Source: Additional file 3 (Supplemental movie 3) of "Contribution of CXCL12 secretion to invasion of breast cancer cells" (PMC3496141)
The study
The authors compare mammary tumours of transgenic mice carrying activated forms of the receptor Neu (HER2/ErbB2), using imaging in living animals and invasion assays, and examine the roles of the chemokine CXCL12 and of macrophages. Neu-NDL is the activated receptor; Neu-YB and Neu-YD are versions in which only one of the major C-terminal tyrosines is kept (1,144 or 1,227).

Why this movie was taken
It is the Neu-YB example in a set of three, one per strain, used to compare tumour cell behaviour in the living tumour. The primary tumour of an anaesthetised mouse was exposed by skin flap surgery and imaged by multiphoton microscopy (880 nm, 25x water lens, 2.3x zoom). Cyan is cyan fluorescent protein, expressed in the tumour through a mammary-specific MMTV promoter system. The faint red signal is not explained. Single panel; stacks every 2 min over 30 min, no printed clock; 15 frames. How the stack was displayed is not stated. White arrows are the authors' marks for areas to watch. Scale bar 25 µm.

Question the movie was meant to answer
Do the fluorescent tumour cells move or change shape over the imaging period, and if so where and how much?

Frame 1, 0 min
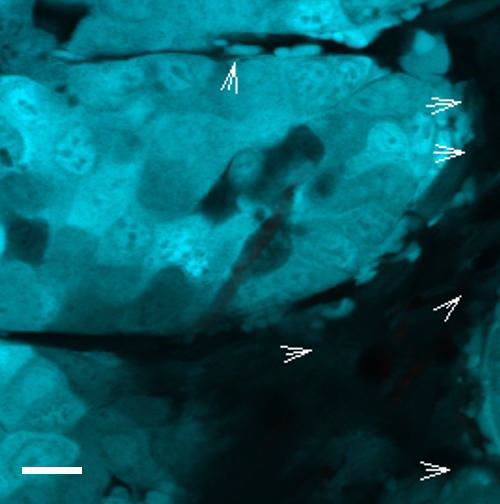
The Neu-YB tumour grows as packed nests of carcinoma cells separated by stroma, and its cells are driven by an activated ErbB2 receptor that keeps one of its major C-terminal tyrosines. In other work, that site (1,144) recruits the adaptor Grb2, linking the receptor to Ras-MAPK signalling and so to growth and motility. Tumour cells can also respond to CXCL12 and to macrophages, which often guide carcinoma cells out of nests. The movie asks how much this receptor makes cells move or change shape in the living tumour.

At the start, the central nest is cohesive, with large cells pressed together and a fairly smooth border along much of its edge. CFP fills cytoplasm and nuclei but spares dark spots, probably nucleoli. Its level varies from cell to cell, suggesting uneven transgene expression; the darkest areas could be weakly expressing tumour cells, unlabelled host cells or spaces.

The edge is less orderly. Small, elongated CFP-positive bodies lie in the narrow cleft above the nest, and rounded ones line its outer margin beside the dark stroma. They could be slender cells, protrusions cut by the optical section, or shed fragments. Several of the authors' arrows point to these borders and the stroma, but one frame cannot show whether anything there is moving.

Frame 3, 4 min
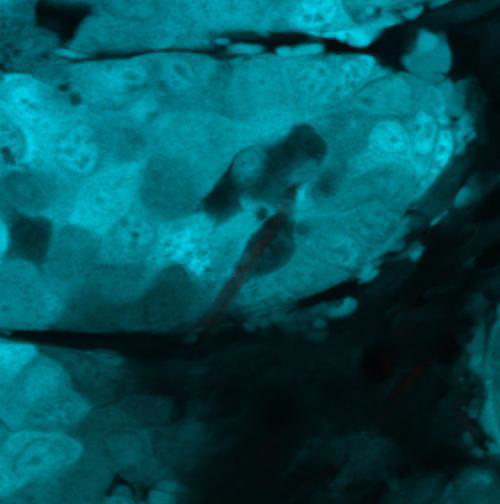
The nest stays cohesive over these four minutes, and no tumour cell can be seen crawling, extending a process or leaving it. At 2 min a band across the nest jerks sideways by about 3 µm while the tissue on either side moves far less, and at 4 min it is back in line. Such an abrupt, shared, reversible jump is the tissue being moved during the scan, probably by a breath or twitch, and not cell migration. The net shift of nest, dark gaps and cleft bodies is only about 1 µm. The rounded body on the outer margin looks fuller, which could be slow reshaping or a slightly different depth.

The marginal bodies keep their spacing and order along the stroma. In other work, fast-moving carcinoma cells in mammary xenografts covered about 1 µm per minute, slow invasive ones about 0.2 µm per minute, and most tumour cells did not move (PMC8674234). A fast cell should have shifted visibly by now; a slow one would not. Nor do four minutes settle whether these bodies are whole cells, protrusions or fragments. Receptor activation alone evidently does not keep every cell moving; firm cell-cell adhesion or a lack of local guidance cues could be holding them.

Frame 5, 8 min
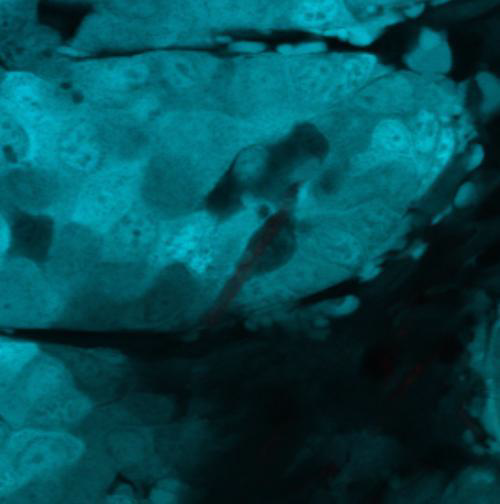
The packed nest holds still while CFP-positive bodies come into view at its rounded tip, so any motility in this interval is confined to the stromal border. Just outside the tip, where only a faint haze was present at 4 min, a large rounded body is distinct by 6 min and persists. Next to it along the margin, a small body appears by 6 min and by 8 min has roughly doubled in area, its stromal edge reaching between 1 and 2 µm further out. The body after that fills out in place.

These could be carcinoma cells or their protrusions bulging into the plane along the nest margin, as cells do along stroma in other mammary tumours. A change in depth is the main alternative, because a small shift can reveal the cap of a rounded body. It is less likely here: nuclei and nucleoli in the adjoining tip cells keep their detail from 4 to 8 min, so the nest itself has not moved noticeably through focus. None of the bodies visibly travels along the border. Continued outward growth against fixed neighbours would favour active protrusion. Inside the nest, cells keep their shapes and contacts, which supports strong cohesion there.

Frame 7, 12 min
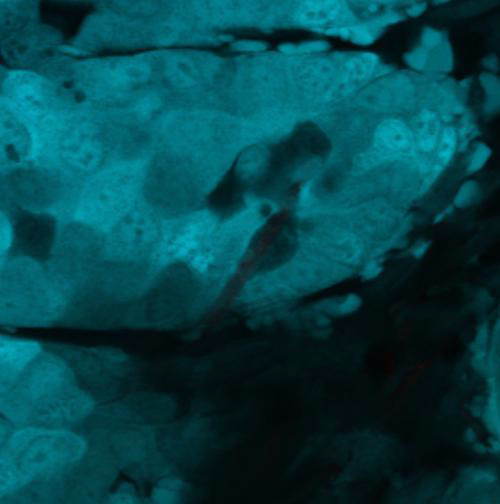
A carcinoma cell body or protrusion at the stromal edge of the nest tip is probably reshaping slowly while the nest interior stays put. The upper of the two rounded CFP-positive bodies along the tip broadens by 10 min. By 12 min it is angular, with its corner about 2 µm further into the stroma than at 8 min once the shared tissue shift is allowed for, and its lower neighbour also fills out slightly.

The interior serves as a depth check. At 10 min part of the nest jerks sideways by about 3 µm, nucleoli appear in one cell and dark cells change outline, so the tissue moved both across and through focus. At 12 min nucleoli, nuclei and cell outlines throughout the nest return to their 8 min appearance, yet the marginal change persists. Since the same plane of the nest shows a larger body, a depth change of the whole nest cannot explain it, though local tilt at the margin could still contribute.

Pushing out a corner while staying beside the nest would suit actin-driven protrusion or a pressure-driven bleb, but actin is not labelled here. No cell has left the nest.

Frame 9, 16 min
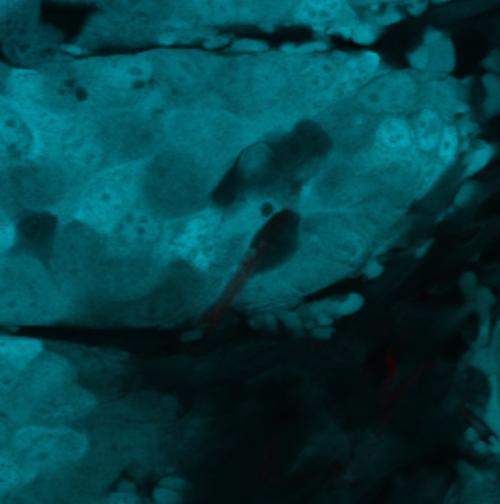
The tumour tissue is mainly shifting in depth now, so many of the new shapes are probably different slices of the same cells and not cells on the move. Deep in the cohesive nest, nucleoli appear in some cells and fade in others, the dark gap changes outline and the unexplained streak loses its inner end. Unlike the 10 min excursion, this shift builds through 14 min and is larger at 16 min.

Across the stroma, where only haze lay at 12 min, a rounded CFP-positive knob about 5 µm wide stands beside a second rounded body at 14 min. By 16 min it is about 6.5 µm wide, with its end about 1 µm further out. Its sudden appearance suits the depth shift; its continued enlargement could be a bleb or protrusion growing, or the plane still settling. At another site marked by the authors, a smoothly domed nest margin facing the same stroma becomes a pointed corner, and the same two readings apply. More bodies also appear in the cleft beside the central nest.

At the nest tip, the upper body keeps the extra reach it had at 12 min and gains little more, while its lower neighbour dims without travelling. No cell visibly leaves the nest, so cohesion still dominates.

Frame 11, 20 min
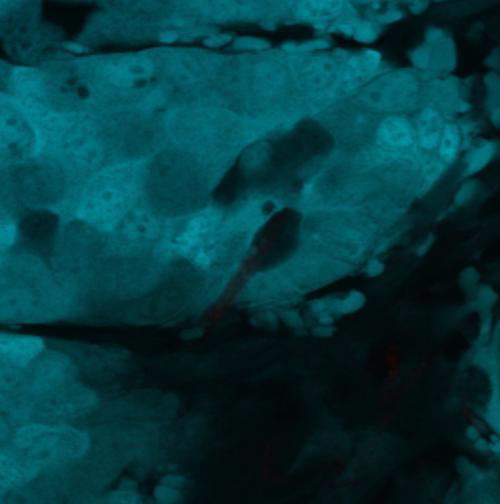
The tumour is nearly still over these four minutes: carcinoma cells in the nest keep their neighbours, outlines and nucleoli, and none crawls out. Nest, dark gaps and most marginal bodies drift together by well under 2 µm, and the depth shift has almost stopped. Changes at the stromal margins are therefore easier to trust now than at 14 to 16 min.

They are small. Across the stroma, the rounded knob beside the second body keeps swelling, from about 6.5 to 7.5 µm wide, and its far end advances by about 1 µm. A slanting CFP-positive strand running from the second body into the stroma also becomes clearer. At the pointed corner of the nest margin facing that stroma, the tip extends by about 1 µm and becomes a blunt finger. Slow protrusion or blebbing would suit this pace, but a slight local tilt could mimic it. Neither structure detaches or invades.

The two bodies along the central nest's tip hold their positions, so the earlier outward growth there has stopped. In the cluster on the nest's stromal margin, a dim seam starts to show between the CFP-positive bodies by 20 min. Adhesion evidently still holds the nest together while only its margins change.

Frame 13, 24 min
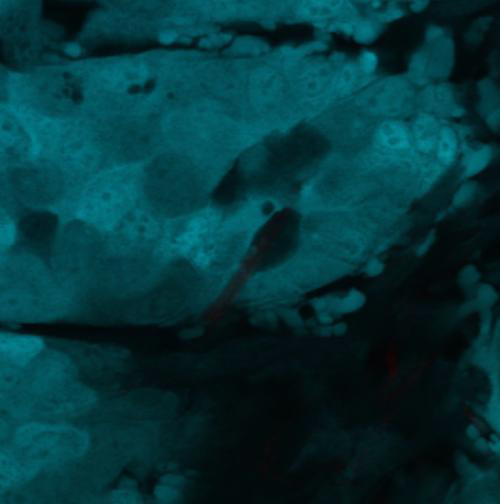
Carcinoma-derived bodies on the nest's stromal margin rearrange within two minutes, while nearby nest cells stay the same. After a further dim seam at 22 min, a sharply rounded dark gap about 6 µm across opens at 24 min among the CFP-positive bodies of the cluster and is darker than the surrounding stroma. At the cluster's outer edge, a new bead appears beside the others, extending that edge about 5 µm along the margin. Cell borders and fine detail in the nest directly beside the cluster do not change, so depth is an unlikely cause. Bodies pulling apart, blebs swelling or an unlabelled host cell pushing between them could all do this; nothing here labels host cells.

The opposite flank of the nest behaves differently. The border facing the cleft jerks about 2 µm toward the interior, dark spots in two cells take new arrangements and nucleoli sharpen near the tip. Such scattered cells are unlikely to remodel together, whereas a brief tissue movement during the scan would reslice them. The cleft bodies also look rounder and regrouped, but lie in this shifted region, so I cannot call that migration.

The knob across the stroma holds position, and no carcinoma cell visibly leaves the nest.

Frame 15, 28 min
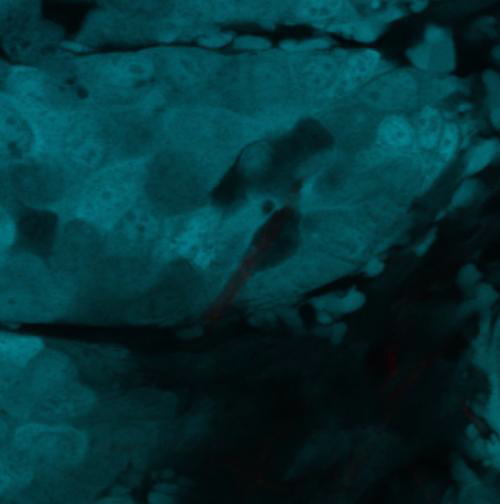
The stromal cluster keeps rearranging in this last interval while the nest beside it stays cohesive. By 26 min the new bead at the cluster's outer edge has lengthened about 3 µm into the stroma, and it stays there at 28 min; its neighbours along the same edge do not move. The dark gap persists and becomes longer. Nest cells alongside keep their fine detail, so this is probably real local reshaping, such as blebbing or protrusion, and not a new slice through a fixed shape. It stops short of a cell entering the stroma, and what fills the gap is unknown.

The tissue beside the cleft is rebounding, not invading. At 26 min cells just inside that flank are already returning while the far side of the cleft is displaced further. By 28 min the border is back toward the cleft, the rounded bodies in it look flattened again, and the dark spots in two cells fade back to their earlier arrangement. This reversal supports my reslicing explanation at 24 min. At the nest tip, a dark patch opens at 26 min and widens at 28 min, but nucleoli change beside it, so depth is the likelier cause.

Over 28 minutes, no carcinoma cell visibly leaves the nest. Motility is confined to its margins; slower or out-of-plane migration remains untested.

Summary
The Neu-YB tumour grows as cohesive nests of CFP-expressing carcinoma cells bordered by dark stroma, with smaller CFP-positive bodies in the clefts and along the margins. The receptor keeps one major C-terminal tyrosine; in other work, tyrosine 1,144 binds Grb2 and can feed growth and motility pathways, and the YB receptor gave more metastasis in mice (PMC13419796). Here, cells inside the nest kept their neighbours throughout, so adhesion or missing guidance cues may restrain them.

Changes concentrated at the margins. A body became distinct at the nest tip by 6 min, pushed its stromal edge outward by about 4 µm until 14 min, then held its place. Across the stroma a rounded knob appeared at 14 min and swelled from about 5 to 8 µm wide by 28 min, while an arrowed corner of another nest margin drew out by 2 to 3 µm from 14 to 24 min. In the stromal cluster a dark gap opened at 24 min and a new bead extended. The tissue drifted about 5 µm overall, jerked sideways by 2 to 3 µm in bands at 2, 10 and 24 min, and changed depth at 10 and 14 to 16 min. The cleft flank's return by 28 min supports reslicing there. CFP fell by nearly half, probably through bleaching, so fading alone does not show cell loss.

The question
The movie answers: nest cells do not move, and small parts of the margins change shape. Comparing 0, 16 and 28 min, the same nest cells and gaps keep their arrangement once the shared drift is allowed for. Three marginal changes are hard to put down to depth, because neighbouring nest cells kept the same detail: growth of the tip body (8 to 12 min, about 2 µm), swelling of the knob (16 to 22 min, about 1 to 2 µm) and the cluster (22 to 26 min, a 6 µm gap and a bead reaching about 5 µm along the margin, then 3 µm into the stroma). Local tilt remains possible for the smaller two. The sudden appearance of the knob at 14 min and the cleft changes at 24 min coincide with tissue movement and do not count. No cell visibly enters the stroma; slow or out-of-plane migration remains untested. The authors report more motility in Neu-YB, but similar knobs and rounded bodies also change beside the tumour tissue in the companion Neu-NDL and Neu-YD movies, and one field per strain cannot show a difference.

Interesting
First, many small, rounded CFP-positive bodies line the clefts and stroma, mostly without visible nuclei. They could be blebs, fragments, small cells or sections through protrusions. I am sure they exist, and fairly sure some change shape, but not what they are. Full stacks with membrane, nuclear and cell-death labels would show whether they connect to living cells.

Second, a dim seam in the stromal cluster at 20 to 22 min becomes a sharp dark gap by 24 min that lengthens to 28 min, beside nest cells that do not change. That it is a local event is fairly certain. An unlabelled host cell, perhaps a macrophage, might be pushing between the bodies; confidence in that is low. Imaging with labelled macrophages, then depleting them or blocking CXCL12 signalling, would test this.

Third, sharply rounded dark spots persist inside or between nest cells, and a CFP-poor elongated region associated with the unexplained red signal runs toward the stroma. The spots could be lipid droplets or vacuoles, and the elongated region a host cell or a channel. Their persistence is fairly certain, their identity is not. Lipid dye, vessel label and leukocyte markers would distinguish these.

